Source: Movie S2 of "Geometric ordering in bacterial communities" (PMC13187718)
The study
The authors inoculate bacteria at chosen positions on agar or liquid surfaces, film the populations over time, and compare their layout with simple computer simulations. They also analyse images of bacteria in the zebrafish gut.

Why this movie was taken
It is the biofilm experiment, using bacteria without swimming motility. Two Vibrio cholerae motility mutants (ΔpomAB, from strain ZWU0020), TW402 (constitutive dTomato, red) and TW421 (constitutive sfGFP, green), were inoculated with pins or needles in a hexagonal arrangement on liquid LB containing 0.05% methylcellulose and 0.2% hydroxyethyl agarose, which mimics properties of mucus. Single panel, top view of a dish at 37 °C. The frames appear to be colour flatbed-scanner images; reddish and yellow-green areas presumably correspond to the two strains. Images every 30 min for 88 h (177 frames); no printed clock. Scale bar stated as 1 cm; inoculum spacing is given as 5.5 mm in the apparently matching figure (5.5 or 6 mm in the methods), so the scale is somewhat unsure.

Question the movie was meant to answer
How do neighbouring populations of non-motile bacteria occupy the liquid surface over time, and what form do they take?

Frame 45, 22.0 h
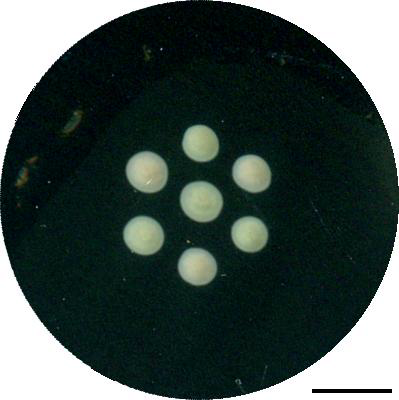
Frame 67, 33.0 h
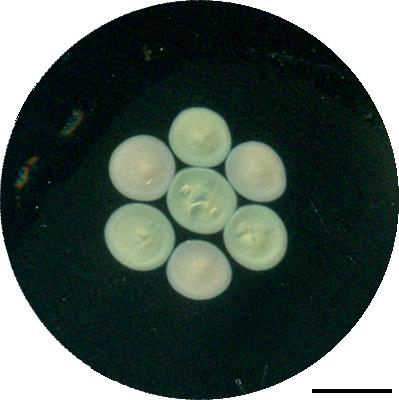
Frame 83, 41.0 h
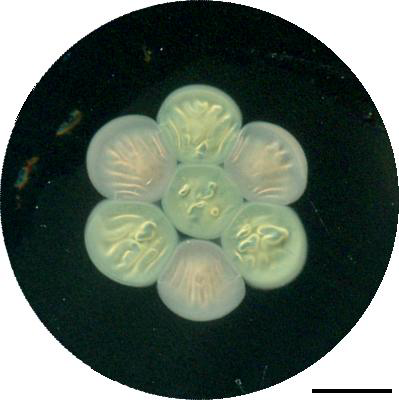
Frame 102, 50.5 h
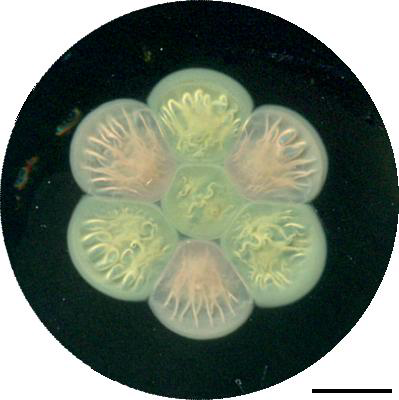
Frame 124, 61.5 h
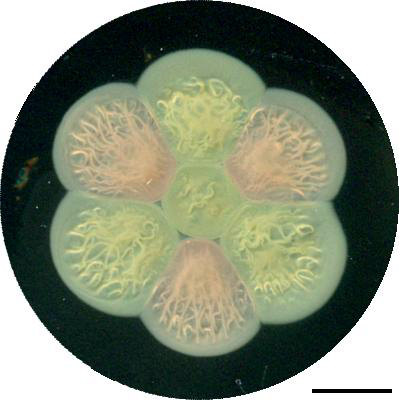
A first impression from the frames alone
Outward spreading roughly doubles for a few hours as neighbours come into contact, then slows as the outer sheets buckle. Seen, by rough reading of the contact sheets against the uncertain printed bar: the top-to-bottom span of the raft grows about 0.3 mm/h from 22.5 to 30 h, about 0.7 mm/h from 32.5 to 40 h, and about 0.4 mm/h from 42.5 to 50 h. The fastest interval is about 37.5-40 h, when the centre becomes fully surrounded and the dTomato sheets begin to fold. The side-to-side span shows a similar but weaker burst. The dTomato discs also turn from opaque to translucent over these hours, so the sheets seem to thin while they spread. Inference: compressed discs may first be pushed outward over the fluid, with buckling then absorbing the excess growth. Alternatives are stretching by a surfactant or surface-tension difference, or a physiological switch that happens to coincide. The notes record faster, one-sided expansion but not a transient that rises and falls.

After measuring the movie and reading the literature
Floating biofilms sprint, then slow to steady spreading
On one plate, all six outer floating cholera-bacterium biofilms spread faster and faster until about 36-39 hours, a few hours after touching their neighbours, and then settled to a slower steady pace as their interiors stopped stretching; the cause was not tested, because no biofilm grew alone.

The cause cannot be settled here: this is one plate, with no isolated disc and no second floating-biofilm movie, so contact, age and size change together.

What is seen is firm. In 6 of 6 outer discs the free margin accelerates, peaks at about 36-39 h and drops to a steady lower speed. The mean is 1.50 px/h at 26-30 h, 3.13 at 35-37.5 h and 1.68 at 50-55 h, the same at three thresholds. Speed at least about doubles from 26-28 h in 5 of 6 and rises 1.6-fold in the sixth. Discs peak at different times, and the scan jump is much later.

Discs first touch at 28.5-34 h, but acceleration starts near 14 h, so contact does not start it. Averaged over discs, an exponential fitted before contact predicts radius through 40 h. That agreement is mostly cancellation: disc by disc at 38 h two discs are well ahead of it, two well behind, and only two within 3 px. Speed per unit radius rises clearly in 4 of 6 discs after contact, so these do sprint beyond size-proportional growth.

The end is clearer. By about 50 h interior stretching is near zero in 6 of 6 outer discs, while margins still advance; synthetic controls show the tracker would have detected uniform stretching. The central disc stops stretching by 33 h, just after being reached by neighbours. Growth has become a rim process. However, two discs were still stretching at about 42 h, after slowing began, so the stop does not time the peak exactly.

Pushing is real but small: founder centres move outward by about 7 px in 5 of 5 usable discs and stop near 42 h, about a fifth of the edge advance. Radial folds strengthen just after the peak in 4 of 6 by eye, but two discs fold earlier. Buckling as brake is untested.

The sharp part may be a thin layer breaking out: the margin jumps within 1-2 h in 4 of 6 discs, the flanks lag mid-margin, and a translucent ring appears in one disc at frame 74. Thickness and surface tension were not measured.

The paper attributes wrinkles to contact and shows only stills. Single Bacillus biofilms on agar are known to accelerate and then slow on a bulk-to-edge transition. The swimming-cell movies expand near-linearly. I rate this as a real, mostly known kind of behaviour in a new setting, with the edge sprint worth an isolated-disc control.

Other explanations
1. A thin layer breaking out of the free margin (wetting, surfactant or loss of edge pinning) as main cause of the burst: about 30%. For: abrupt kinks in 4 of 6 discs (e.g. 2.4 to 4.0 px/h in the top disc, 2.7 to 4.1 in upper left, over 1-1.5 h); the same 4 of 6 show the relative burst; the fast phase peaks near mid-margin first and 1-3 h later at a flank; a translucent ring appears outside the opaque upper-left disc at frame 74. Against: a separate ring is clear by eye in 1 of 6, suggestive in upper right; weak in the two lower green discs; thickness and surface tension not measured. 
2. Push from contact, ended by buckling (the reader's view): about 17%. For: founder centres move outward in 5 of 5 usable outer discs, about 5-10 px, mean about 7, between 28 and 42 h, then stop; radial folds look strongest 1-3 h after the peak in 4 of 6 discs, by eye; the relative burst follows contact; peak time leans towards last contact (p 0.09). Against: displacement is about 20% of the 34-px edge advance; no link to first contact; lower left and lower right fold before peaking. 
3. Age-dependent switch: about 6%; no isolated disc. 
4. Artefact: under 2%.

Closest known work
Nearest: PMC6491038 (opened at passages). Bacillus subtilis biofilm colonies on agar accelerate and then decelerate, explained as a nutrient-driven change from bulk to edge growth. Same: speed rises and falls, with no neighbours invoked. Different: agar, not liquid; a continuing decline rather than a plateau; no neighbour contact or folding in the passages read. Left as new: the same kind of rise and fall in floating V. cholerae sheets with a steady rim speed afterwards, and a sharp edge jump in 4 of 6 discs. 
PMC8157956 (opened at passages): V. cholerae pellicles wrinkle when growth confined by the well wall builds compression. Same material and folding; no free margin or edge speed in the passages read. 
PMC9561665 (opened at passages): matrix control of pellicle wrinkling; no edge speed in passages read. 
PMC12106844 (abstract only): linear expansion of E. coli colonies on solid. 
PMC5569112 (abstract only): osmotic swelling drives V. cholerae biofilm expansion. 
PMC13187718: source paper.

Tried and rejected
Scan jump and threshold artefact: excluded. First contact as timer: rho -0.05. My own first claim, that the burst is just pre-contact exponential growth running on: it fits the mean but fails disc by disc in 4 of 6, so it was narrowed. Full shift/stretch/rim split: failed its synthetic null before folding, passes at about 42-50 h. Founder track of the upper-left disc dropped (fixed scratch; its drift check also failed). Debris near the upper-left margin reshapes slightly near 35.5 h: too ambiguous. A check crashed, redone as a check.

